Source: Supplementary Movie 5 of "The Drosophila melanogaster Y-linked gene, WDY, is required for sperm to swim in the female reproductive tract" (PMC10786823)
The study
The authors make CRISPR mutants of WDY and compare sperm from mutant and control males in successive regions of the male and female reproductive tracts.

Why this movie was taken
It is the control recording for the posterior testis, the region where individualized sperm collect and coil before leaving the testis. The male carries a control Y chromosome (which control line is not stated). Sperm heads are labelled with Protamine-GFP, shown here in greyscale; tails are not labelled. The reproductive tract was dissected into PBS and mounted with spacers so the coverslip would not compress it. It was filmed by screen-recording the live preview of a fluorescence microscope, then converted to a constant 60 frames per second, so many of the 301 frames are repeats. There is a single panel, with no clock, scale bar or labels; total real duration is not stated. The structures in view are not individually identified.

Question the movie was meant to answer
What, if anything, do labelled sperm heads do within the posterior testis of a control male?

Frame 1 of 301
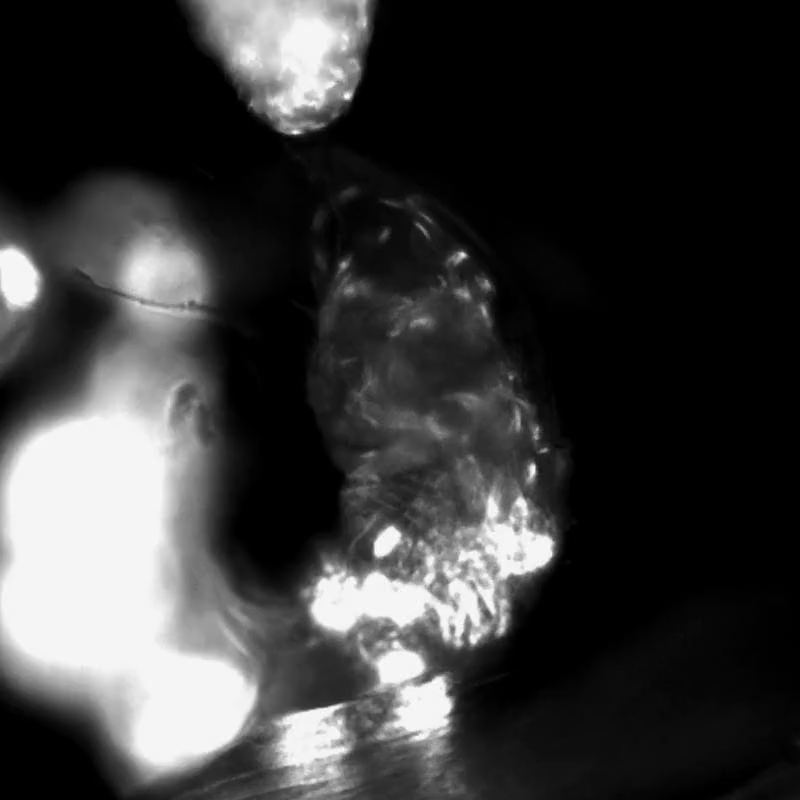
The posterior testis is where *Drosophila* sperm finish development and wait to leave. Known from other work: each germline cyst makes 64 sperm with needle-like heads and tails nearly 2 mm long. After individualization the cyst coils and enters the terminal epithelium with its heads facing the seminal vesicle, then rotates so that the heads point away, and sperm are pulled out of the head cyst cell tail first through the testicular duct (PMC6398457). Dynein in the axoneme bends the tail. Protamine-GFP marks the compacted chromatin of late spermatid and sperm nuclei, so here tail activity can be inferred only from heads that are carried along. The control recording asks whether that happens when WDY, a Y-linked gene, is presumably intact.

Labelled nuclei crowd one end of the central sac, where finger-like clusters suggest heads still aligned in cyst bundles, probably in the terminal epithelium. The signal saturates over much of that end, so single heads cannot be counted there. The opposite end tapers into a faint, thin-walled neck that reaches the tip of a brightly labelled lobe packed with small spots and streaks. That lobe is therefore probably the sperm-filled seminal vesicle, and the tapered end the exit toward it. Scattered streaks there and along the margins are probably single heads or small groups, and the faint curved texture may reflect coiled cysts. The intense, out-of-focus body alongside could be another fold of the tract, but its identity is unconfirmed. One still frame cannot show whether the sperm are motile.

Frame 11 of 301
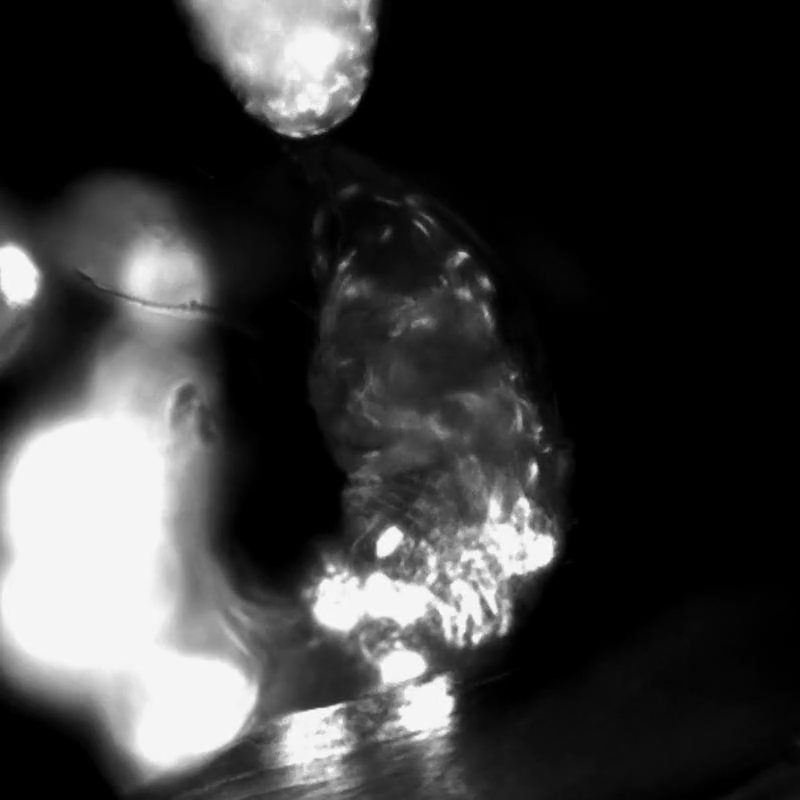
The labelled heads in the posterior testis keep their arrangement over this interval: the finger-like clusters at the crowded end and the separate streaks along the sac margin can be matched one for one, with no head clearly sliding past its neighbours. This is only about a sixth of a second of playback and includes repeated frames, so it cannot show that the sperm are immotile. Tails could also be bending without moving the heads, especially if the heads are still held in their cysts.

What does move is tissue. The neighbouring lobe, probably the seminal vesicle, broadens by roughly 6–10%, its two sides moving apart with each new image, while the whole sac shifts slightly toward its outer margin and the out-of-focus body hardly moves. A change of width cannot be stage drift. Relaxation of the muscle sheath that wraps the testis and seminal vesicle is a likely cause, though contents pushed down from farther along the vesicle, or rolling of a lobe that is not round, could also broaden it. Sperm motility must therefore be judged from heads moving relative to the tissue around them.

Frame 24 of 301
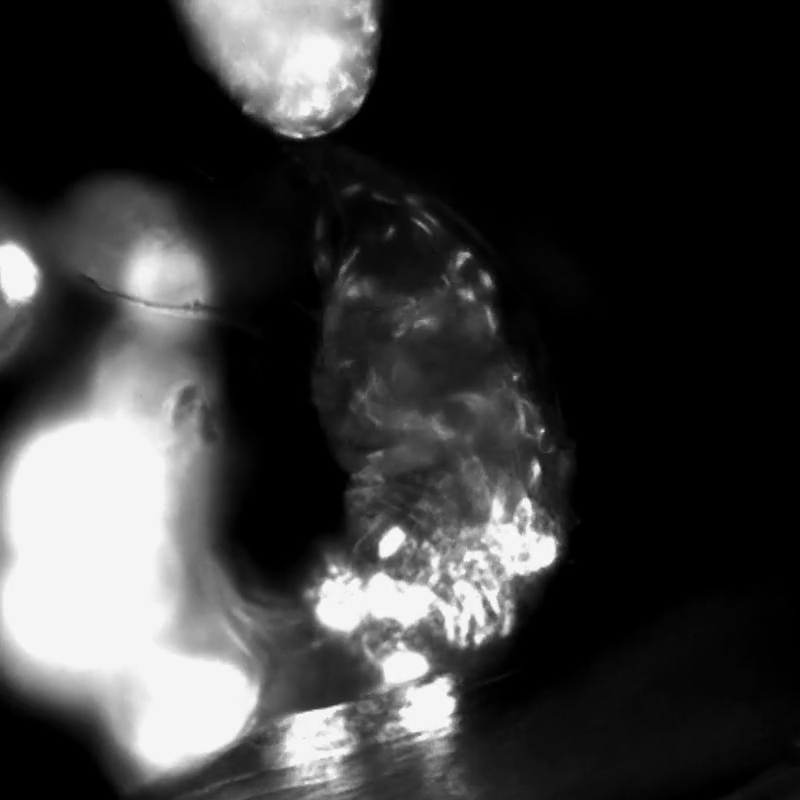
The sac and the sperm in it move together as one unit, while the mature heads at its crowded end stay locked in place. The finger-like clusters and the bright compact body beside them shift sideways by the same small amount as the sac, keeping their spacing and angles. The neighbouring lobe keeps broadening, both sides still moving outward, and the large out-of-focus body stays put, so changing muscle tone in the lobe's wall, or filling, still explains this better than stage drift. Heads still gripped by head cyst cells would probably behave this way even if their tails were beating.

The separate heads along the outer margin are less clear-cut. A few faint streaks there change outline as the sac shifts, and one just above the crowded end comes to look more hooked. A loose head bending or turning as its tail pulls could do this, but so could a slight change of focus, so it is only a hint of motility. No head visibly travels.

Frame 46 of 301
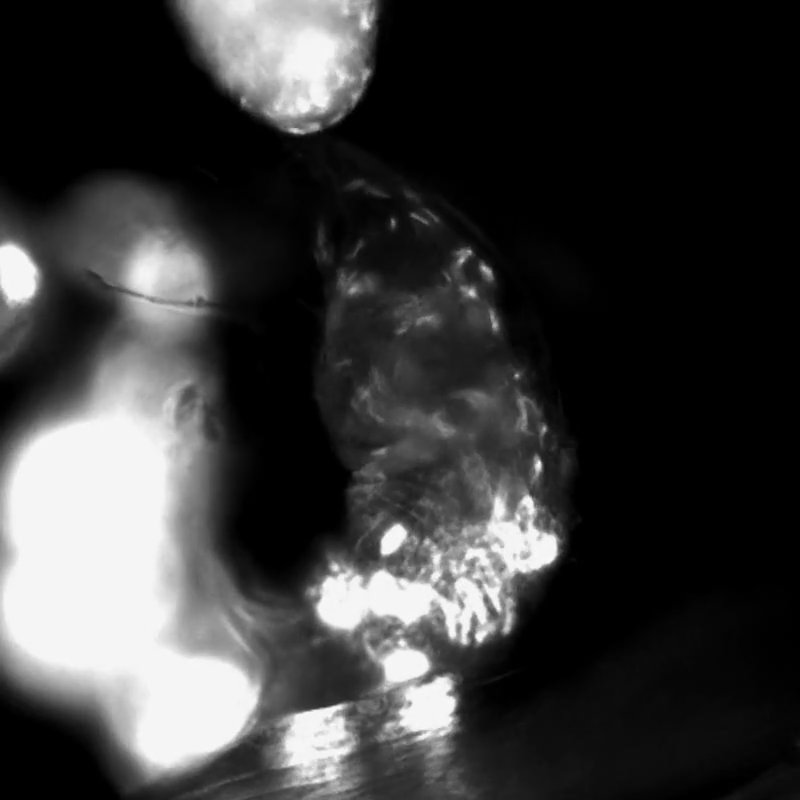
The heads at the sac's tapered end, away from the crowded bundles, now give a stronger hint of independent movement. The whole sac shifts slightly toward the neighbouring lobe, more at the tapered end than at the crowded end, and the lobe, which has stopped broadening, draws back the same way. This uneven displacement again fits the sheath muscle or fluid flow deforming the tissue.

Within that shared shift, a small isolated head turns by about 30°, from slanted to upright, and moves farther toward the apex than the close parallel pair beside it. The pair's inner member turns only about 10° and its outer member hardly at all. A longer streak near the inner margin also changes outline, separating from the blurred heads at its base. Tail bending could swing loosely held heads like this, and such unequal turning is hard to get from sideways tissue movement alone, though a drift in focus could change outlines too. No head swims any distance.

The finger-like clusters stay in register, so those heads are probably still anchored, whatever their unlabelled tails are doing.

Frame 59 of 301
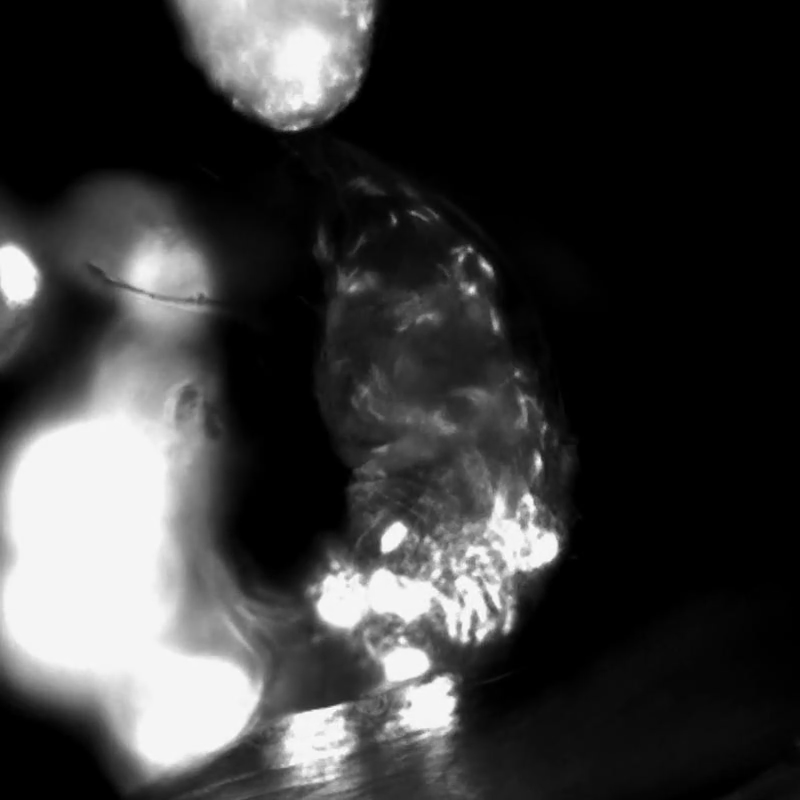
A few heads at the tapered end of the sac keep turning, which adds to the case that tails are pulling on them. The small head beside the close pair tilts by about another 15°, past upright, without travelling far. The pair itself flattens only slightly and may be starting to arch. A nearby slanted streak looks somewhat longer and thinner.

Sideways tissue movement explains these changes less well now. The neighbouring lobe keeps drawing back, but the tapered end barely follows it sideways. A loosely held head pulled by a beating axoneme would turn like this. Slight tilting of the sac or a change in focus could still contribute, and this interval shows no repeated back-and-forth beat.

The finger-like clusters at the crowded end keep their spacing and angles, so those heads still look held in place. No head swims away.

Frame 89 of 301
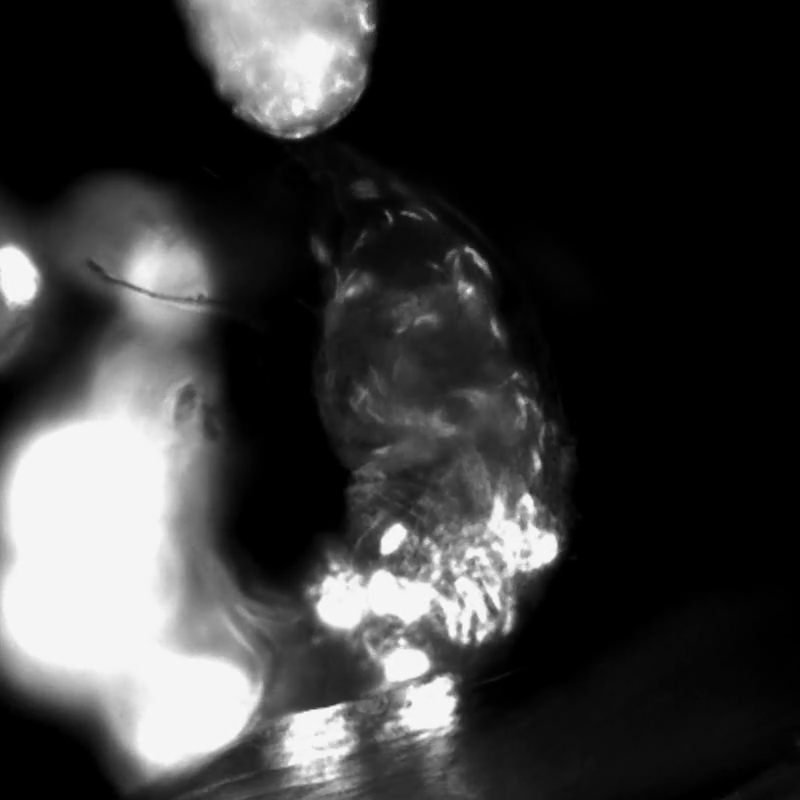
The heads at the tapered end keep changing shape and orientation relative to one another, which strengthens the case that tail activity is pulling on them, though none swims away. Along the outer margin, a loose ring of heads gradually resolves into a peaked, then hooked arrangement. The close pair spreads from side by side toward a more end-to-end line because its inner member turns and slips toward the inner margin while the outer member, against the wall, keeps its angle. The small head next to it tilts further, keeping its distance from the pair. Because neighbours change differently, a simple shift of the whole sac cannot explain it.

Tissue movement still contributes. The neighbouring lobe advances slightly toward the sac and starts to narrow as its internal pattern changes, and some marginal heads slip a little toward the crowded end, as if the sheath were shortening. One apical streak blurs into a patch, probably leaving focus, so some reshaping could come from tilt.

The finger-like clusters stay in register, so this deformation and any head flexing remain local to the tapered region. There is still no clear rhythmic beat.

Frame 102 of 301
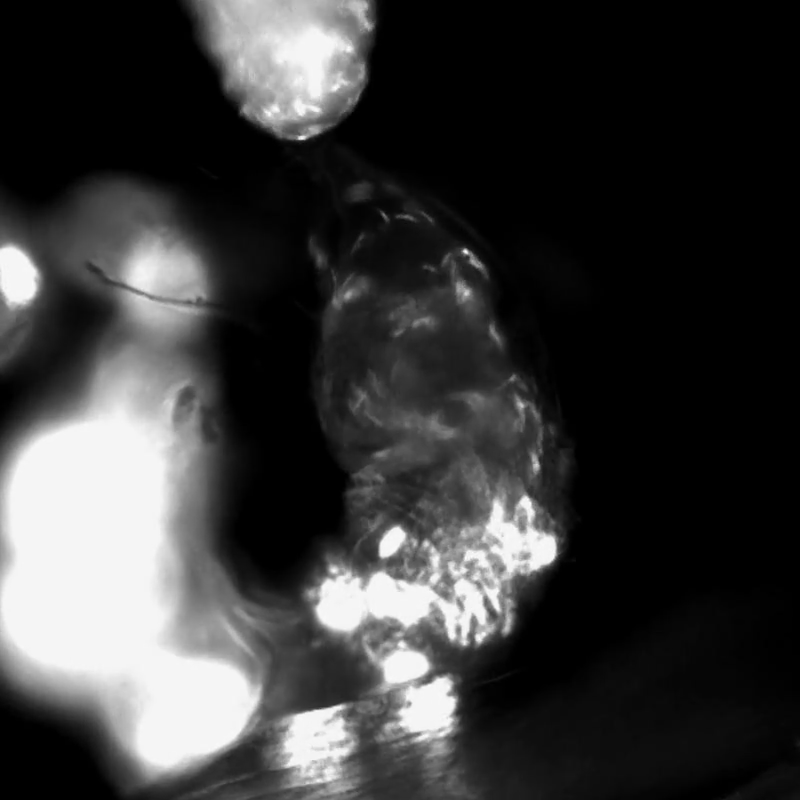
The neighbouring lobe now narrows, which again points to local contraction, probably of the muscle sheath, rather than stage drift. It loses about 6% of its width, mostly by its inner side drawing in, while its outer side hardly moves, and the bright spots inside it rearrange. The sac meanwhile slips slightly the other way and toward its crowded end.

Against that small shared shift, heads at the tapered end keep rearranging. The small head leans over by another 10–15°, and the pair's inner member turns toward level, so that the pair, recently spread end to end, now reads as one shallow arch. The hooked group on the outer margin becomes more compact as its outer arm shortens. Unequal changes among neighbours fit tails tugging on loosely held heads, but slight rolling of the sac could foreshorten some streaks too.

The finger-like clusters shift together without separating, consistent with heads still anchored in their cysts. No head swims away, and no beat rhythm can be read.

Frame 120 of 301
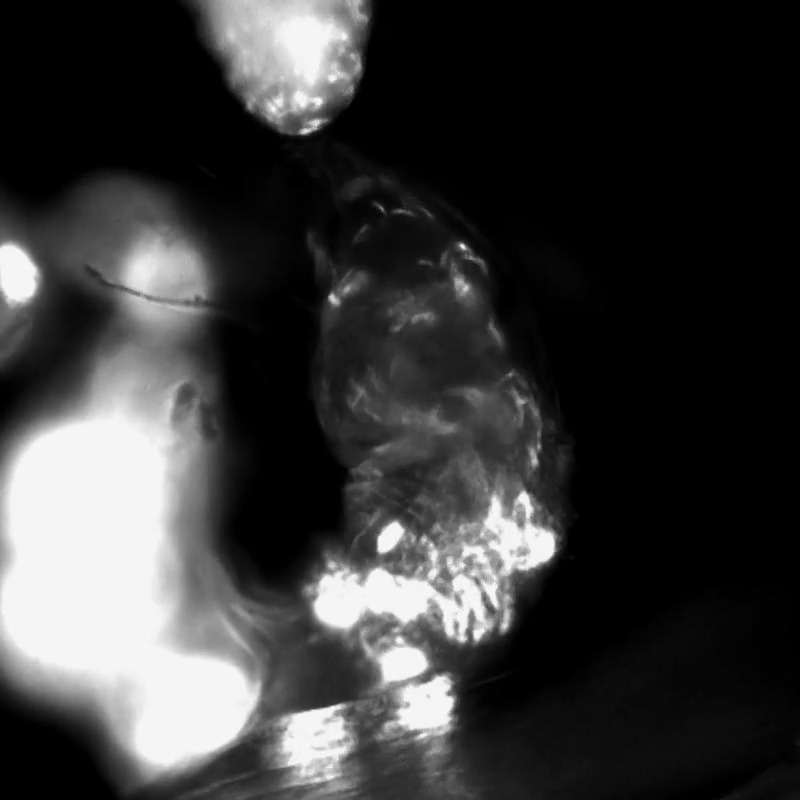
Tissue movement dominates this interval, and its main event is contraction of the neighbouring lobe: it narrows further, most strongly near its tip, while drawing back. The sac and its crowded end follow it slightly, so all three now shift toward the lobe's far side. The lobe's internal spots also rearrange. Narrowing together with a shared pull fits sheath muscle contracting along the tract, with fluid flow a weaker alternative.

On the sac's inner margin, one end of a diffuse cluster of heads sharpens into a compact bright point late in the interval. A head probably turned toward the viewer or came into focus there; a tail could have swung it, but so could rolling of the sac. Near the apex, the small head leans over by about another 10°. Across the sac, the hooked group opens slightly again, its outer arm becoming more distinct. That partial reversal fits heads flexing in place, though one reversal is not a beat.

The finger-like clusters stay in register, and no head swims away.

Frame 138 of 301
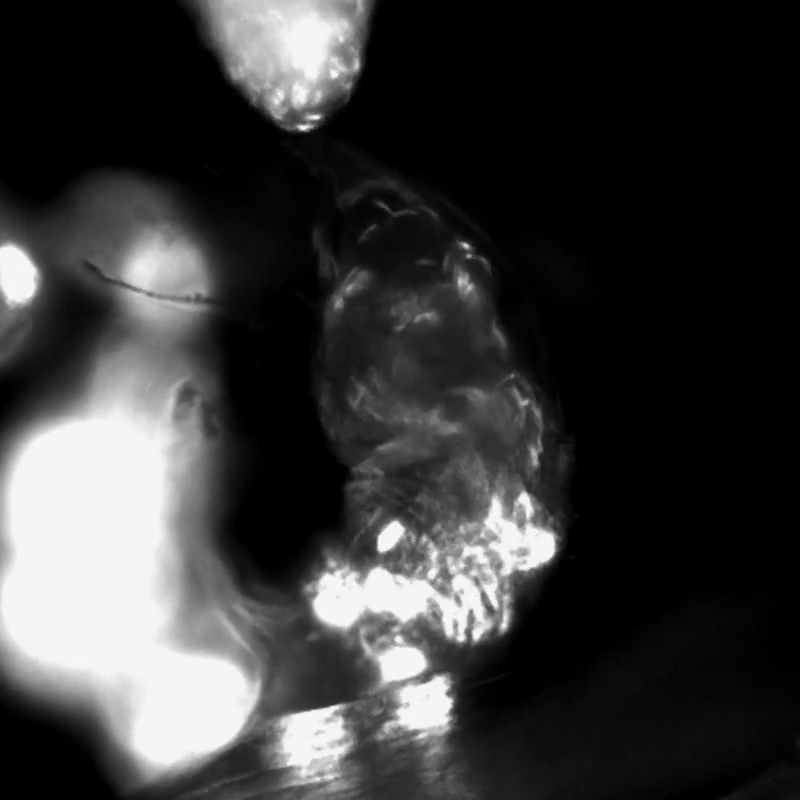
A head on the sac's inner margin probably turns back, or leaves focus, which reverses the change seen just before. Its compact bright point fades by mid-interval into a dimmer streak alongside its neighbours. A tail swinging a loosely held head could do this, but so could the sac rolling back, and one such reversal is not a measured beat.

Tissue movement continues: the tapered end slips slightly toward the outer margin, carrying its heads and the thin material on its inner side, while the crowded end hardly moves. The neighbouring lobe draws back a little more and reaches its narrowest near the tip, with its internal spots rearranged, which fits a continuing contraction of its wall.

Within that shared slip, the small head, still leaning over, comes end to end with the pair's inner member, so the two read as one shallow wavy line; the pair's outer member stays against the wall as before. The diffuse patch at the apex draws out into a curved band, perhaps as it tilts into focus. The finger-like clusters stay in register, so those heads still look anchored. No head swims away.

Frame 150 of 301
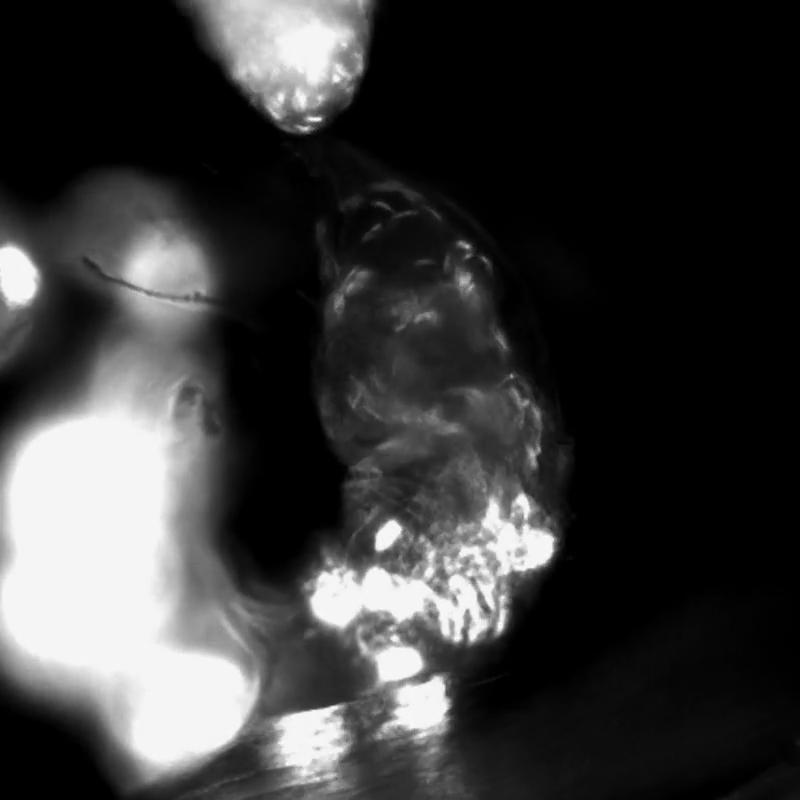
The sac now rocks slightly, its two ends moving in opposite directions. The crowded end, with its compact bright bodies, drifts gradually toward the large out-of-focus body, while heads and thin material at the tapered end edge toward the outer margin. The neighbouring lobe begins to broaden again, reversing its recent narrowing, as its wall probably relaxes. Opposed motion within one organ fits local pull by the muscle sheath, though fluid flow could pivot a loosely tethered sac.

At the tapered end, the small head and the pair's inner member, last read as one wavy line, separate into two distinct arcs. Each has turned a little further, the small head now lying well over toward level. The slanted streak beside them turns the other way and has crept closer to them. These opposite turns fit loosely held heads pulled by their own tails; rocking of the sac would tend to turn neighbours alike. The heads along the mid-sac margins change little.

The finger-like clusters mostly keep their order, but the gaps between some become slightly clearer, probably because that end tilts or shifts focus. This does not show heads coming free, and none swims away.

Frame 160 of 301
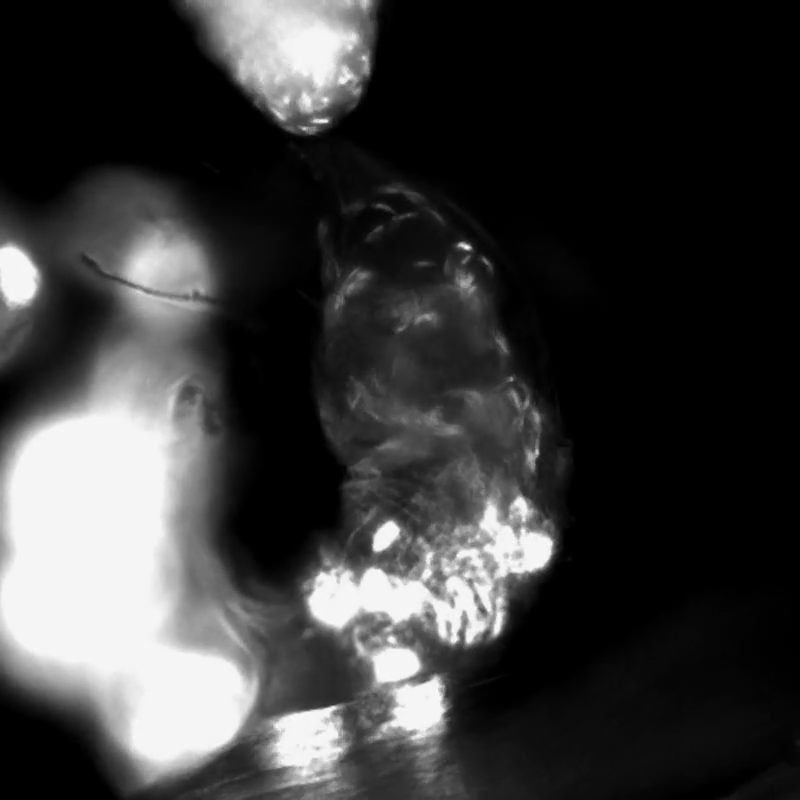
The sac keeps rocking the way it was: its crowded end slides a little further toward the out-of-focus body, while the tapered end edges slightly the opposite way. The neighbouring lobe goes on broadening, mainly on its outer-margin side. Local changes in sheath tone still explain this best, though fluid flow pivoting the sac remains possible.

Against that slow motion, some loosely placed heads change on their own. In the upper group on the outer margin, near the tapered end, a head sharpens into a small bright point late in the interval and its neighbours now outline a small ring. Further down the same margin, closer to the crowded end, a hooked streak opens into a narrow loop. Tails probably swing or bend these heads in place, extending the signs of activity beyond the tapered tip, but a head tipping into focus as the sac rolls could look the same.

The two arcs at the apex change little. The finger-like clusters travel together and keep their order, as anchored heads would. No head swims away, and no beat is resolved.

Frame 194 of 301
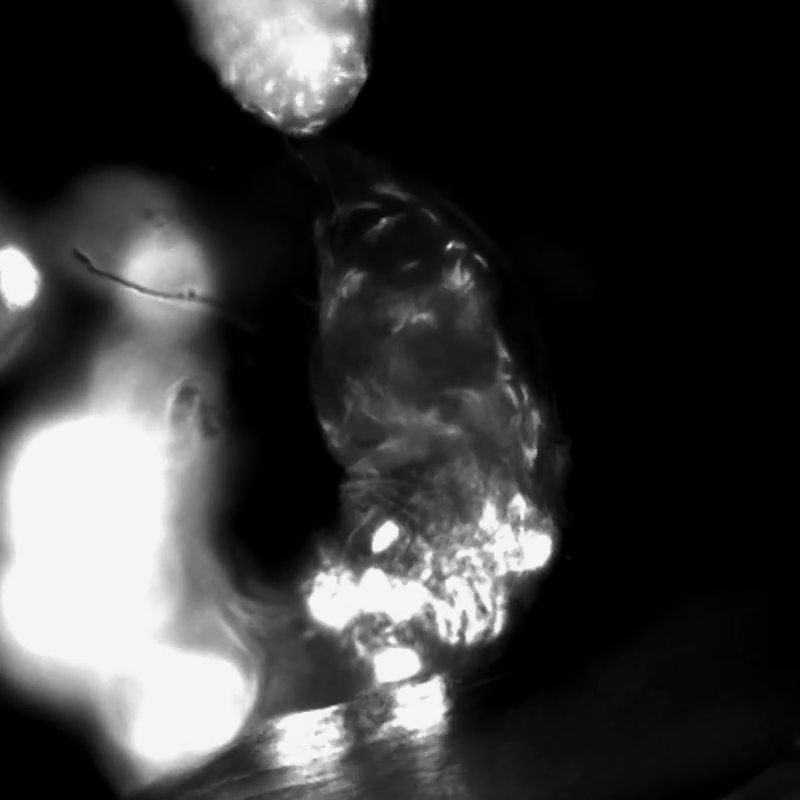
Heads near the apex now change place as well as angle. The small head lies almost level and glides along the apical wall toward the inner margin, by more than half its own length. Below it, the pair's former inner member and the slanted streak come together from opposite sides into one line, and a bright spot grows where they meet. Two neighbours moving in opposite directions cannot both be carried by rolling of the sac, so their tails are probably driving them. The other member of the original pair, against the outer wall, keeps its angle.

Elsewhere, the ring in the upper outer-margin group closes into a capped peak as its bright head flattens across the top, a separate small head beside that group tilts from nearly level to slanted, and lower on the margin the narrow loop resolves into separate streaks. A cluster also comes into view on the lower inner margin.

The sac's rocking partly reverses: the tapered end swings back toward the out-of-focus body while the crowded end stays almost still, and a thin dark filament beside the sac shifts the same way. The lobe reaches a second broad phase near mid-interval and then starts to narrow, its spots rearranging. The finger-like clusters keep their order, consistent with anchored heads.

